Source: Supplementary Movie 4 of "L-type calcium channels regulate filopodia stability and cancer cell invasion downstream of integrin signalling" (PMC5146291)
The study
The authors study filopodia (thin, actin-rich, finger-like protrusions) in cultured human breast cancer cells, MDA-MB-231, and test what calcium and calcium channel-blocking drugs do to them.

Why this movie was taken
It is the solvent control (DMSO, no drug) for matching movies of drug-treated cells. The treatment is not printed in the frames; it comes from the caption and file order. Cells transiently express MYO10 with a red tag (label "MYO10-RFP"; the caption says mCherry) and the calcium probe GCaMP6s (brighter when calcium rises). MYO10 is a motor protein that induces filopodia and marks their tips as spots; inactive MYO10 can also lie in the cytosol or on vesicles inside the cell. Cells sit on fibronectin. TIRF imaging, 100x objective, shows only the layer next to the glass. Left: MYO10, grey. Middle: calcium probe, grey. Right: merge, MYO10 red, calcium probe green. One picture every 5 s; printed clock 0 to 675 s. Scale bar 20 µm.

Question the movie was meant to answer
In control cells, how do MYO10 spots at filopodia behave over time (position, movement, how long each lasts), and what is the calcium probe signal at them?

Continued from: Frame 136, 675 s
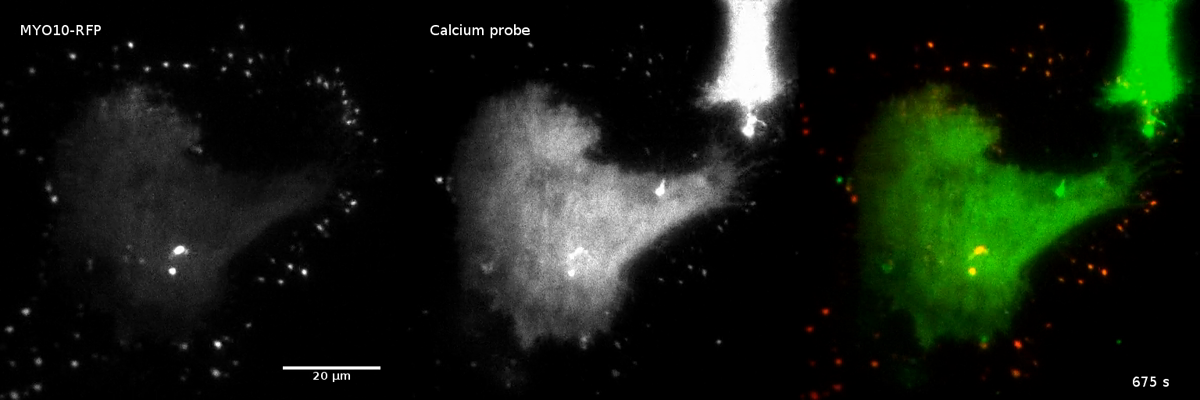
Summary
Most MYO10-positive tips persist outside a cell that continually reshapes its edge. In other work, MYO10 tethers integrins at filopodial tips and helps activate them there, rather than carrying them (PMC8456781), which could anchor tips to fibronectin. Here, about 70% of 46 distant spots stay within roughly 1 µm from 0 to 675 s; the rest vanish, move or flicker. Around the contact, MYO10 spots rise from about eight to fifteen by 145 s and then persist. Meanwhile the upper lobe advances and turns serrated from about 170 s, the arm's upper edge recedes 2 to 3.5 µm by 60 s, and the lower-left margin thins.

GCaMP6s reports several brief regional rises: upper lobe at 10 s, left body at 25 s, lower and central body near 70 s, left body and arm at 120–130 s, and left and centre at 205 s. A broad rise of about a quarter follows at 225 s and is gone by 230 s. After a quiet period, a surge confined to the arm's contact end starts at 480 s, saturates at 485–490 s and has cleared by 500 s. Stores or channels could supply this calcium, and pumps probably clear it. Outlying spots show no matching response. The neighbour's lobe advances until about 350 s, then shrinks, faster after 495 s, leaving a thin neck and branches by 675 s.

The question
The movie answers this partly. Position and movement are clear: most distant MYO10 spots barely move, with lifetimes of at least 675 s. A minority turn over; tips above the gap shift by about 2 µm (270–335 s) and a lower-left spot is replaced by satellites (200–345 s). Dots on the upper lobe are shorter-lived.

Calcium at the tips is unresolved. Many outlying spots carry a faint, steady probe signal, with no clear flashes even at 225 and 485 s. That argues against frequent, large, lasting flashes, but events shorter than 5 s could be missed. Fixed bleed-through cannot explain the signal fully, since the ratio of probe to MYO10 differs about tenfold between bright spots, although uneven illumination may add to this. Tips cut off from cytosolic calcium or detached remnants remain possible. Without comparing many drug-treated cells, no drug effect can be judged.

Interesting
1. MYO10 spots around the contact stay in place as the arm and neighbour withdraw (145–675 s). They may be tips on long retraction fibres, or remnants left on the matrix. I am confident of the persistence, not of the continuity. Membrane and actin labels, plus photobleaching of single spots, would test it: connected tips should recover MYO10.

2. A calcium surge fills the arm's contact end at 485 s, and the neighbour's withdrawal speeds up within about 10 to 30 s. Because that withdrawal began slowly near 360 s, rising tension may have caused the surge, for example through PIEZO1, which gives local flickers under traction in other cells (PMC6685976). One event cannot establish this. Faster imaging with a less saturated probe, blocking PIEZO1 or IP3 receptors, and local calcium uncaging would test it.

3. Tip probe signals ignore the body's rise at 225 s although some protrusions near the contact brighten with the arm at 485 s. Tips may be isolated from cytosolic calcium, or detached. Cells expressing MYO10-RFP alone, and a tip-targeted ratiometric sensor during ionomycin treatment, would separate these from residual bleed-through.

